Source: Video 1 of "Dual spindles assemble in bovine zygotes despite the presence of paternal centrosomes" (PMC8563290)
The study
The authors use bovine zygotes made by in vitro fertilisation to study how the spindle apparatus is built in the first division of the embryo. At this stage the maternal and paternal genomes start out in two separate pronuclei, and the zygote has inherited centrioles from the sperm. They combine staining of fixed zygotes with live light-sheet imaging.

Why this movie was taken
Fixed zygotes give only snapshots, so live zygotes were filmed to follow the process over time. One zygote is shown, injected with mRNA at the pronuclear stage; no drug treatment is stated. Green is EGFP-MAP4 (microtubules); magenta is H2B-mCherry (chromatin). Single panel, apparently a 3D rendering of light-sheet stacks. One stack every 2.5 min; recording starts 2.5 min before the first nuclear envelope breakdown. The printed clock runs from 0 to 2 h 10 min, so its zero is not breakdown itself. Scale bar 10 µm. Playback 30 frames/s; many frames are repeats.

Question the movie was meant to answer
Where are microtubules found relative to the chromatin during the first mitosis, and how does their arrangement change over time?

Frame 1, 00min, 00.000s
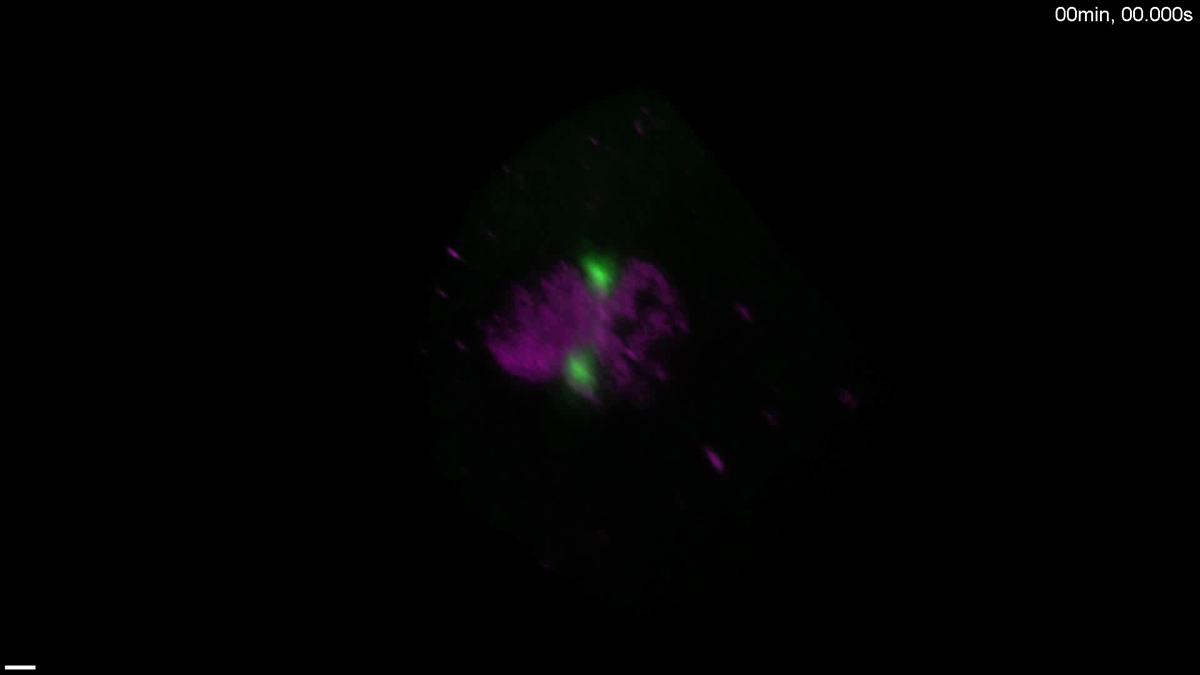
The bovine zygote is about to enter its first mitosis with its two parental genomes still packaged in separate pronuclei, and it must build a spindle that captures both sets of chromosomes. The sperm supplies centrioles, which normally duplicate and recruit maternal pericentriolar material, giving two centrosomes that nucleate microtubules. Once the nuclear envelopes break down, microtubules can reach the chromosomes, and in many cells chromatin also promotes microtubule assembly around itself. The film can therefore test whether centrosomes and chromatin organise one shared array from the start, or whether each genome first gathers its own microtubules before they merge.

At this point the pronuclei have already met: H2B marks two chromatin masses side by side, and no spindle lies between or around them. EGFP-MAP4, which binds along microtubules, is concentrated in two compact foci at opposite ends of the groove where the pronuclei abut. These are probably the separated centrosomes, though centrioles are not labelled. Chromatin in one pronucleus is clumped around dark gaps, consistent with prophase condensation, while the other looks more uniform. Little MAP4 signal overlies the chromatin, as expected if the envelopes still exclude microtubules; recording began 2.5 min before the first breakdown. The markers do not reveal which pronucleus is maternal.

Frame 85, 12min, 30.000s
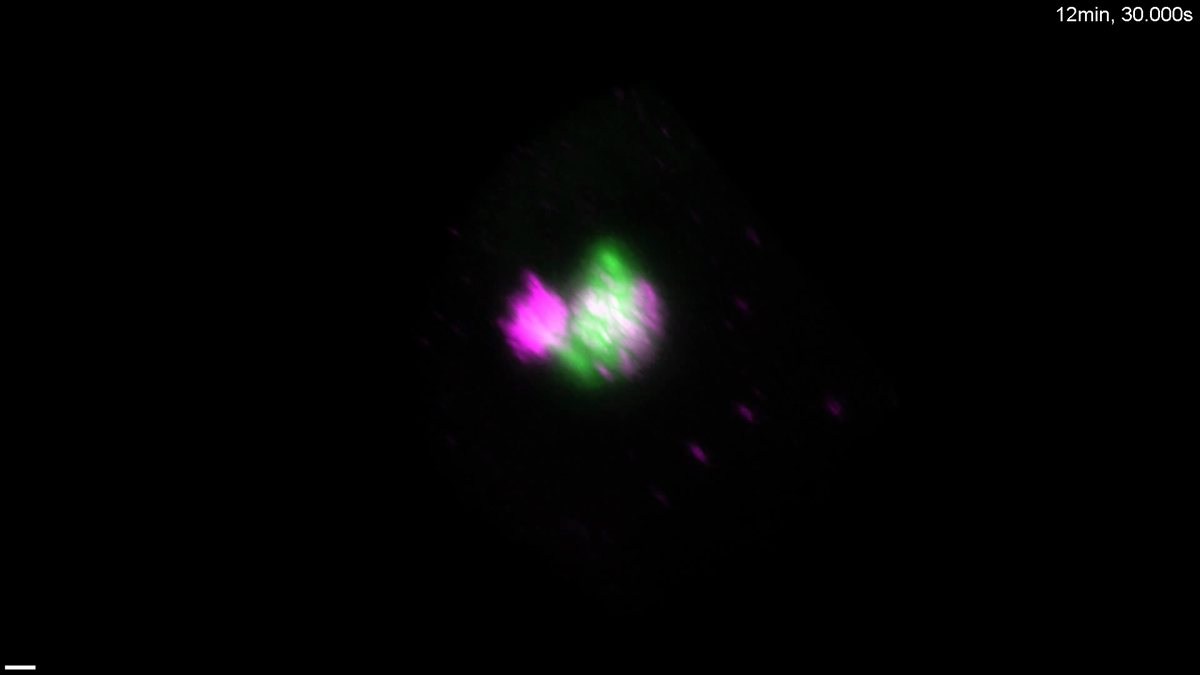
The zygote is building its first microtubule array around one parental genome and, by the end of this interval, is starting a second around the other. The clumped pronucleus probably opened at about 2.5 min, when its dark gaps vanish and a faint MAP4 haze enters it. Microtubules spread over it from 5 min, and by 12.5 min they fill most of its chromatin and taper toward the two original foci, so both probable centrosomes now act as poles. Growth from the poles fits the sequence, but chromatin-promoted assembly may contribute.

The partner genome follows about 5 min later. A similar haze fills it by about 7.5 min, suggesting that its envelope opened then, although no envelope marker confirms this. At 10 min a thin MAP4 fibre runs into it from one of the foci, and by 12.5 min a bundle of fibres from the same focus crosses its inner half, set off from the first array by a dimmer cleft. Its chromosomes meanwhile condense into a dense, H2B-bright mass whose outer edge still has little MAP4. The genomes are therefore gathering microtubules one after the other, and one pole seems to serve both.

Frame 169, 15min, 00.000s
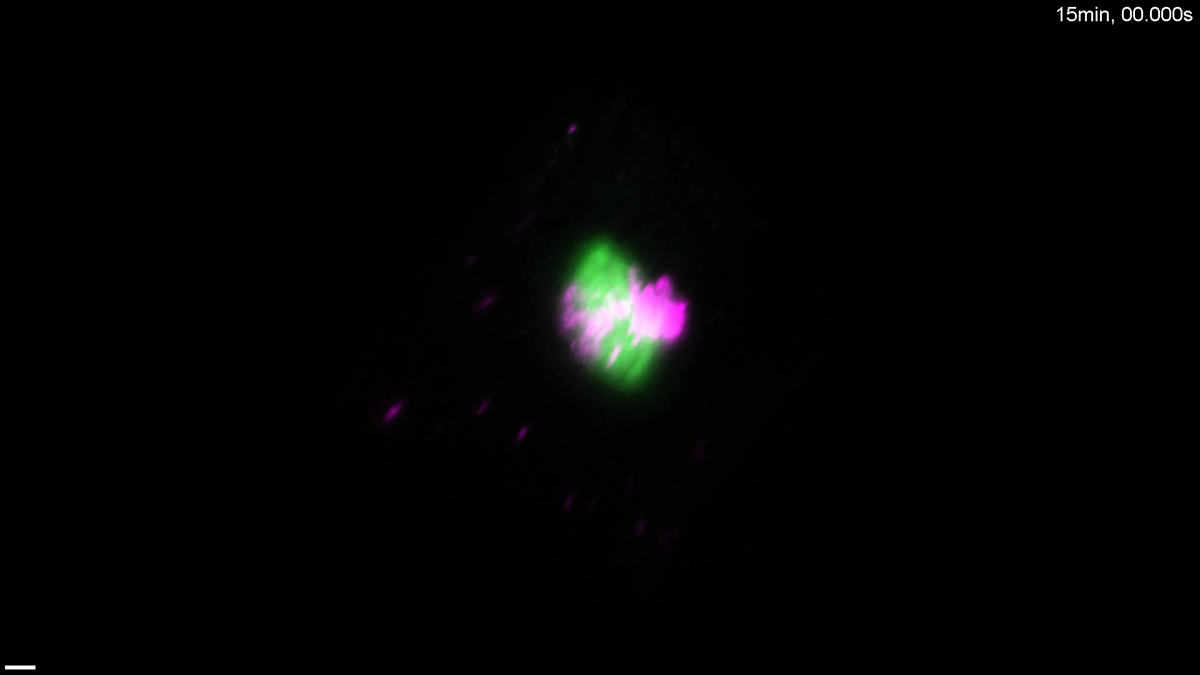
The zygote is sorting one parental genome on a bipolar spindle while a second array grows through the other. Between 12.5 and 15 min, the first spindle's MAP4-rich pole regions broaden and become clearer of chromatin, while its chromosomes gather from a scattered ball into an irregular band between the poles. This is early congression, probably driven by kinetochore attachments and by motors pushing chromosome arms away from the poles; some chromosomes still lie off the band.

The partner genome remains compact, but MAP4 now fills most of its inner half, thinning toward its outer margin. Its fibres splay from one pole of the first spindle and diverge from that spindle, so the whole array has a V shape with one arm per genome. The two genomes are thus probably building separate microtubule arrays that share a pole, rather than one genome simply waiting outside. The partner's switch of sides is only the rendering being rotated with the clock stopped at 15 min.

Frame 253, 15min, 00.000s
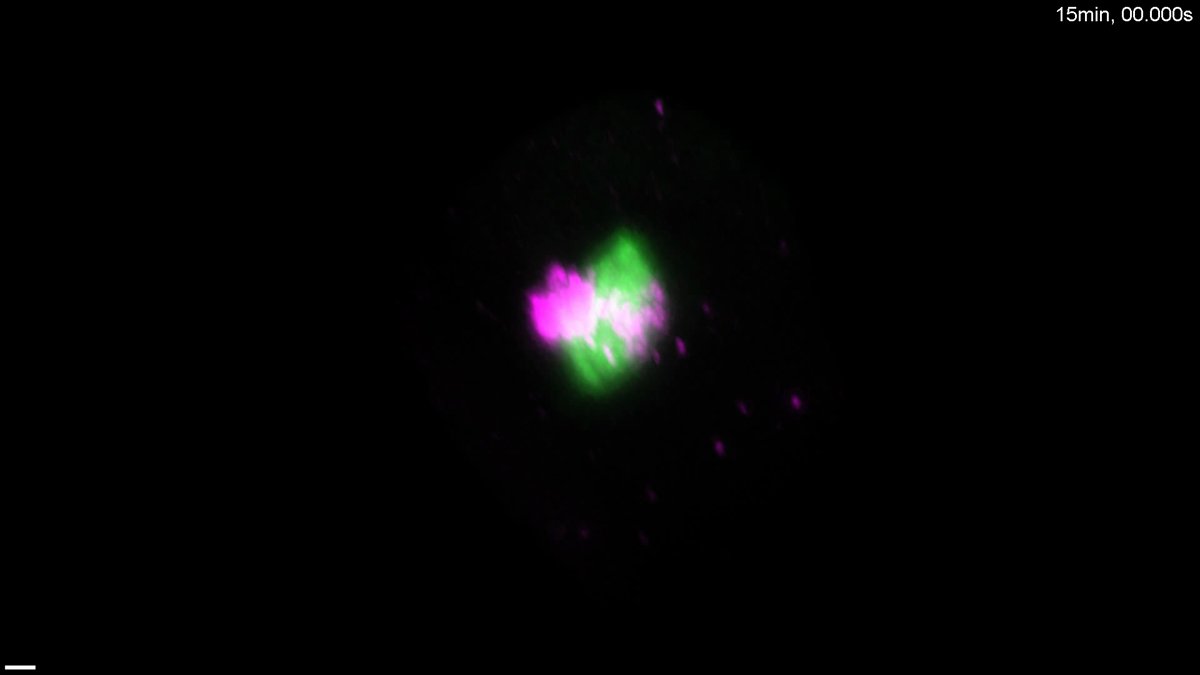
The zygote did not advance over this interval: the clock stays at 15 min while the rendering turns, so these are new views of one moment in early congression. They show that the two parental genomes are still separate chromosome groups, each with its own set of microtubules. In the most side-on view, a narrow cleft divides the compact partner genome from the chromosomes spread across the first spindle, and MAP4 dims along the same line, so two arms diverge from one shared pole.

The partner's arm consists of fibres that run from that pole through its inner half and fan out toward its outer margin, where MAP4 is still sparse. They do not visibly converge on a second pole, and the gap toward the first spindle's other pole is only faintly filled. The partner therefore has a distinct array that is anchored at one end but not yet clearly bipolar. Fibres among the chromosomes argue against an intact envelope, although kinetochore attachment cannot be judged with these markers.

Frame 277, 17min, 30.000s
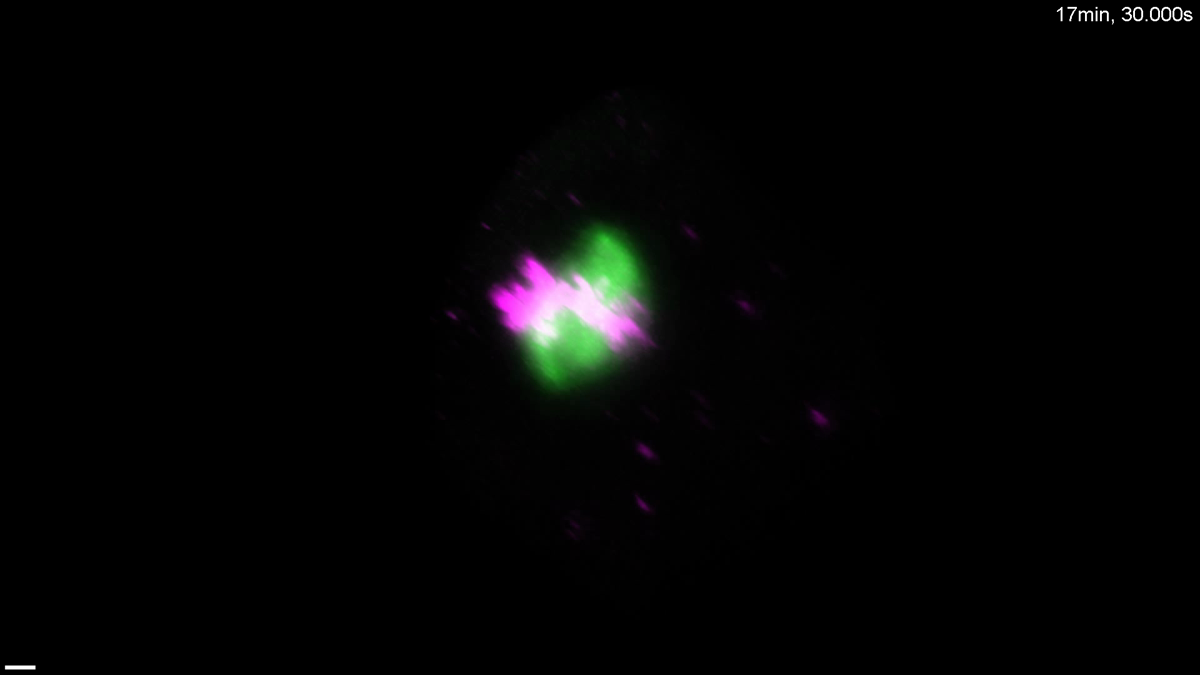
The zygote is now merging the microtubule arrays of its two parental genomes. Between 15 and 17.5 min, seen from nearly the same angle, the MAP4-dim cleft between the two arms fills in, and the cleft between the chromosome groups closes so that H2B forms one continuous, irregular band. The first genome's chromosomes also tighten into a narrower plate, and the chromosome that trailed into one spindle half is no longer separate from it, so congression is continuing.

The amount of MAP4 over the partner's chromosomes changes little, which suggests that its existing array is swinging into line with the first more than that microtubules are only now arriving. Cross-linking motors that slide and zip neighbouring bundles together could close the V this fast; capture of the partner's kinetochores from the first spindle may contribute. Joining is incomplete: the partner's outer chromosomes still project beyond the spindle as MAP4-poor fingers, and a continuous band does not show that the genomes have mixed, because H2B labels both alike.

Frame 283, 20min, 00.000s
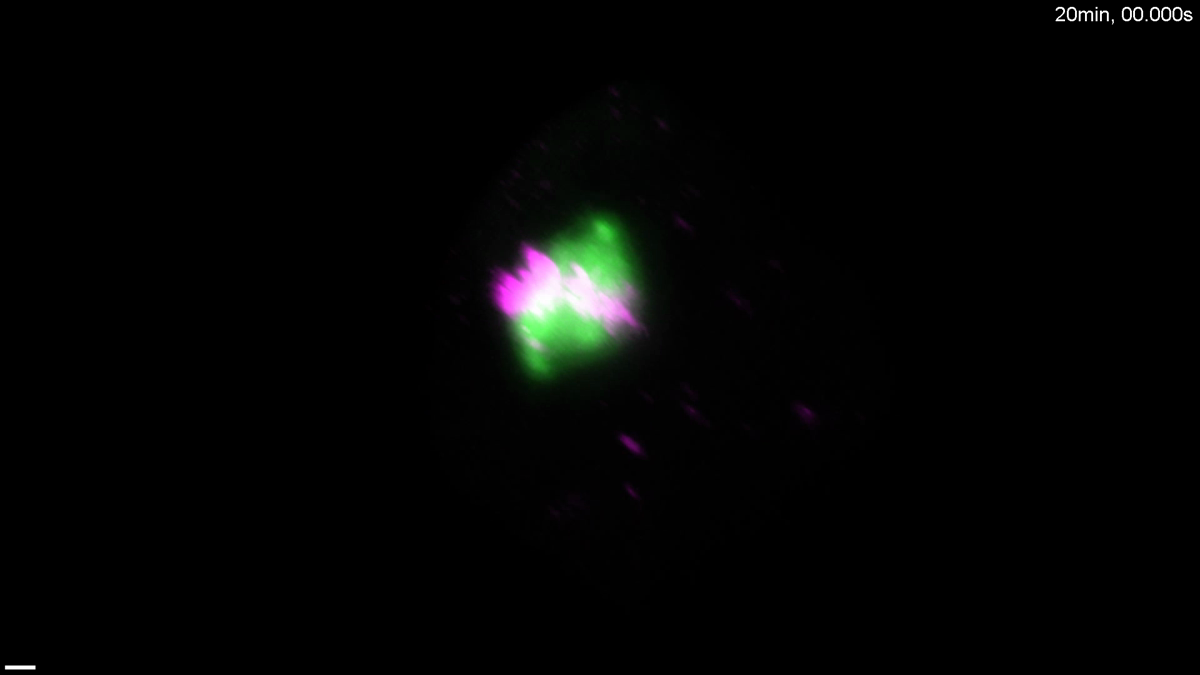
The zygote is fusing the two arrays into one broad bipolar spindle that holds both parental genomes. Between 17.5 and 20 min, the spindle half that had stayed narrow broadens toward the partner, filling the gap beside it, and MAP4 deepens through the partner's chromosomes. The densest MAP4 of the whole spindle now lies at the partner's base, on the side of the shared pole, so the later genome's array has caught up with the first. Local chromatin-promoted assembly, growth from the poles and bundling of the two arrays could all contribute.

The spindle poles lie at opposite corners of the widened array, each drawn into a tip with a small MAP4 concentration at one, consistent with centrosomal focusing while the body of the spindle spreads sideways.

Congression is unfinished. A small H2B-positive piece now lies off the band, toward the pole nearer the partner, perhaps a captured chromosome pulled poleward before alignment. The partner's outer fingers remain MAP4-poor, and a notch on one side of the band suggests the genomes are joined but still distinct.

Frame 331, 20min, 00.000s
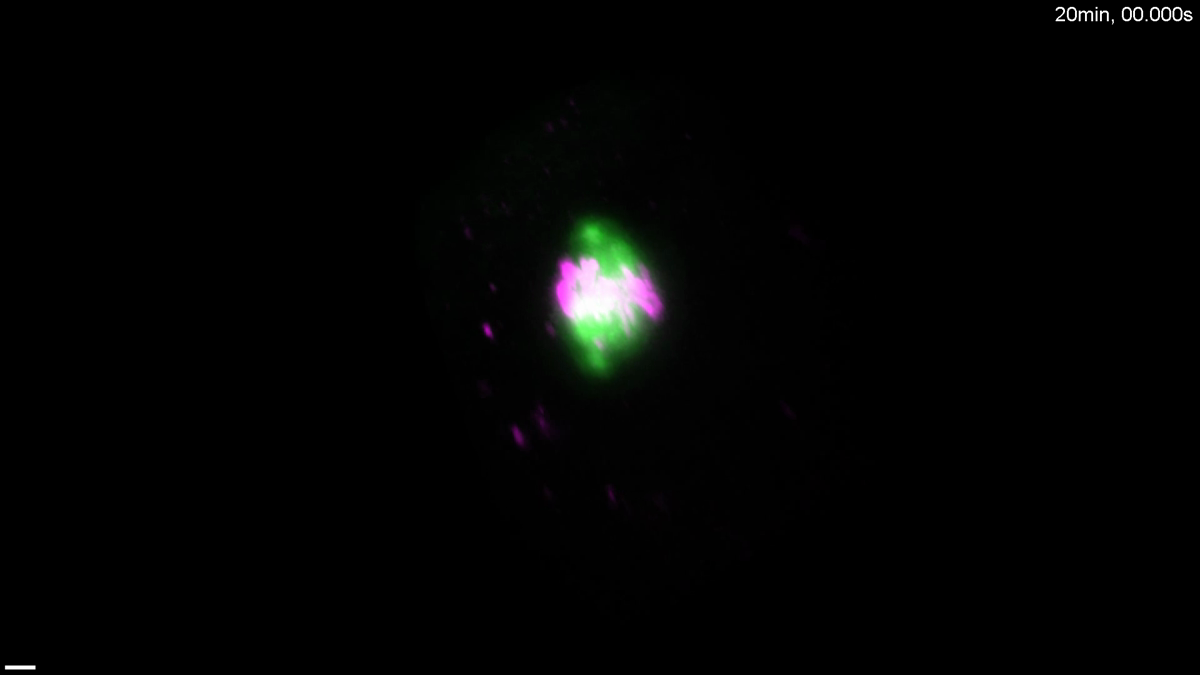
The zygote did not advance here: the clock holds at 20 min while the rendering turns, so these are new views of the same spindle. They show that it is bipolar but not round in cross-section. It looks broad when the two genomes lie side by side, yet narrows to a spindle shape with a MAP4 focus at each tip when turned. This flattened form fits two arrays lying side by side and joined at their poles, which are probably organised by centrosomes and stay focused; one array that spread sideways would look similar at this moment alone.

The small off-band chromatin piece stays within the same spindle half at every angle, so it is probably on the spindle rather than merely overlapping it, as expected for a chromosome still to congress.

The new view also refines the earlier contrast between genomes. Chromosomes at the opposite edge of the band, apparently from the first genome, also project where MAP4 is sparse, so peripheral chromosomes of both groups may lie outside the densest microtubules. The partner still protrudes as a distinct cluster, with a notch beside it.

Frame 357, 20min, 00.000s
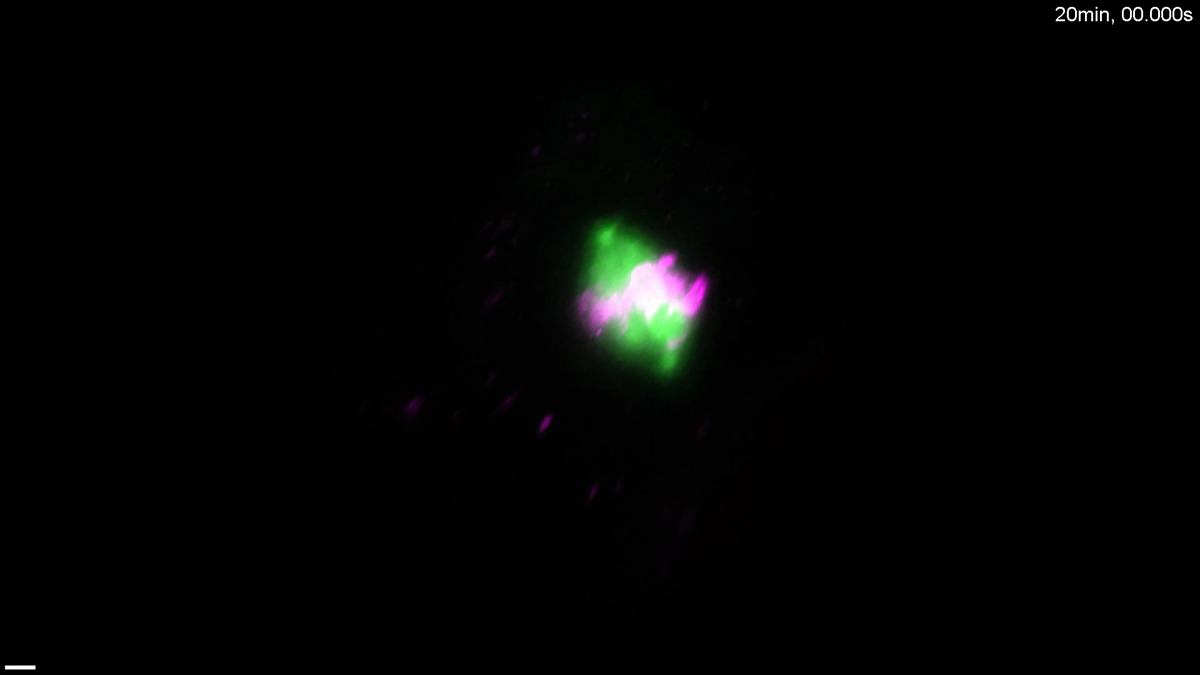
The zygote did not advance: the clock stays at 20 min while the rendering turns, so the change from a narrow to a broad spindle is again a change of view. The broad view shows that the bipolar array is skewed. One pole lies closer to the first genome's side and the other closer to the partner's, with the chromosome band running between the two MAP4-rich halves.

The partner's outermost fingers project at the corner farthest from the opposite pole, where MAP4 is sparse. Microtubules from that distant pole may therefore be the last to reach these chromosomes, which would leave them poorly aligned. The first genome's outer edge is also MAP4-poor, supporting the earlier refinement.

The off-band chromatin piece remains near the partner-side pole, so congression is still incomplete. The small H2B speck now meeting the spindle's flank shifts against it as the view turns, so it is probably not a stray spindle chromosome.

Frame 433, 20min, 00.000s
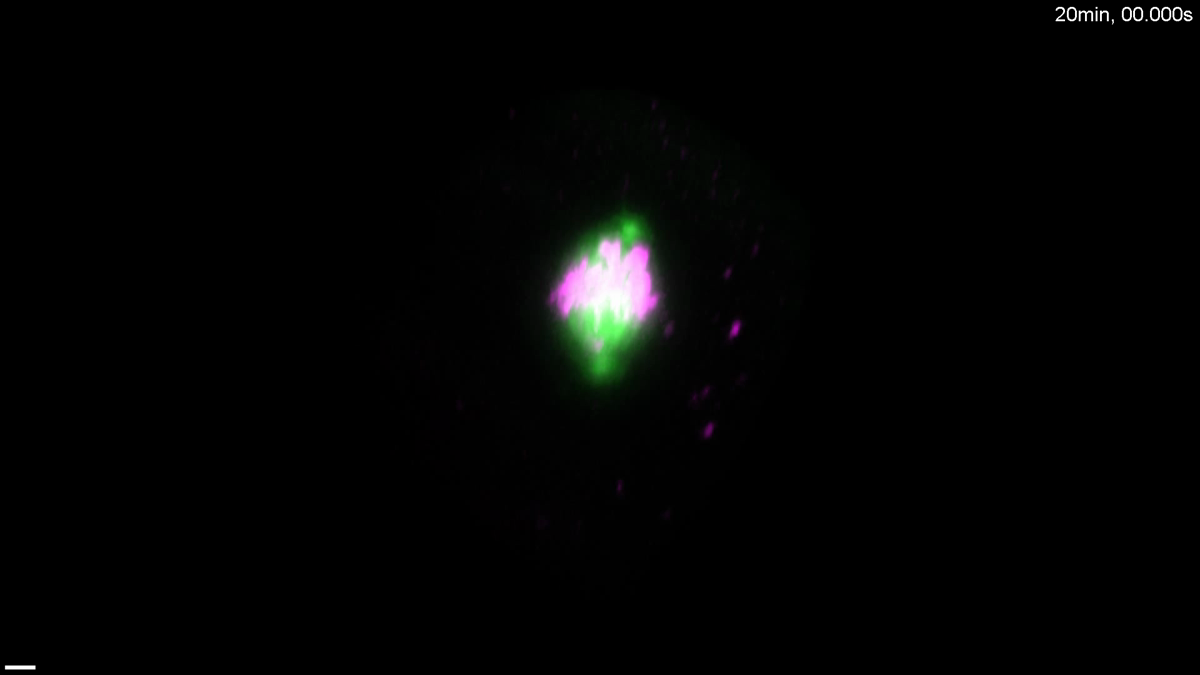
The zygote did not advance: the clock stays at 20 min while the rendering turns, but the new views show better how incompletely the two parental genomes have joined. At intermediate angles the chromosome band is pinched into two lobes, with MAP4 from both spindle halves filling the indentations, so the notch seen earlier on one side has a counterpart on the other. The genomes therefore probably still occupy separate territories within one bipolar array, although H2B cannot exclude limited mixing at the waist.

The first genome's lobe overlaps MAP4 across most of its width, whereas the partner's outer chromosomes stay MAP4-poor and splay toward the more distant pole. In the narrow view chromatin seems to reach almost to that pole, but the broad views place these chromosomes beside the spindle half, so this is overlap in projection. The off-band piece stays near the partner-side pole, still awaiting congression.

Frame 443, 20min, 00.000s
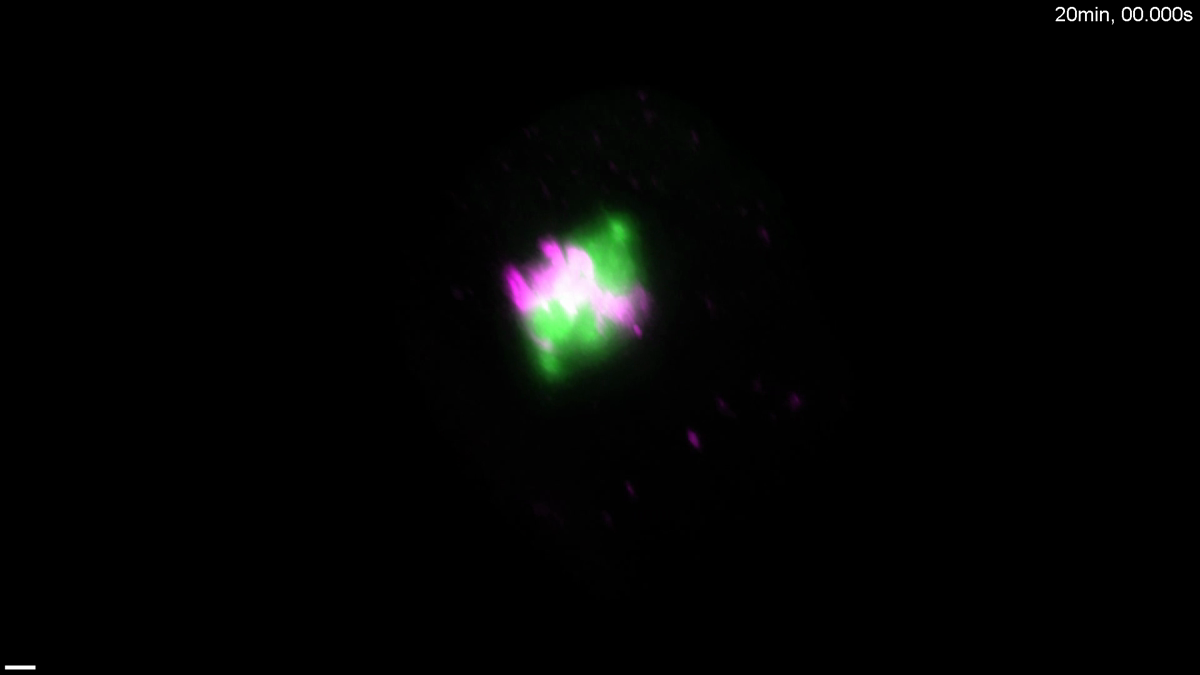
The zygote did not advance: the clock stays at 20 min while the rendering turns from the narrow to the broad side of the spindle. The new views show that the two spindle halves do not serve the genomes equally. The half whose pole lies nearer the partner spans almost the whole chromosome band, and MAP4 fills the gaps between short chromatin projections along that face, as expected where microtubule bundles run between chromosomes. The other half comes into view mainly over the first genome's side, while the partner's long fingers splay beside it with little MAP4. These chromosomes may therefore still lack enough microtubules from the distant pole to balance their positions, although attachment itself is not labelled.

The off-band piece now looks like a short streak along the outer edge of the partner-side half, consistent with a single chromosome seen lengthwise and not yet congressed.

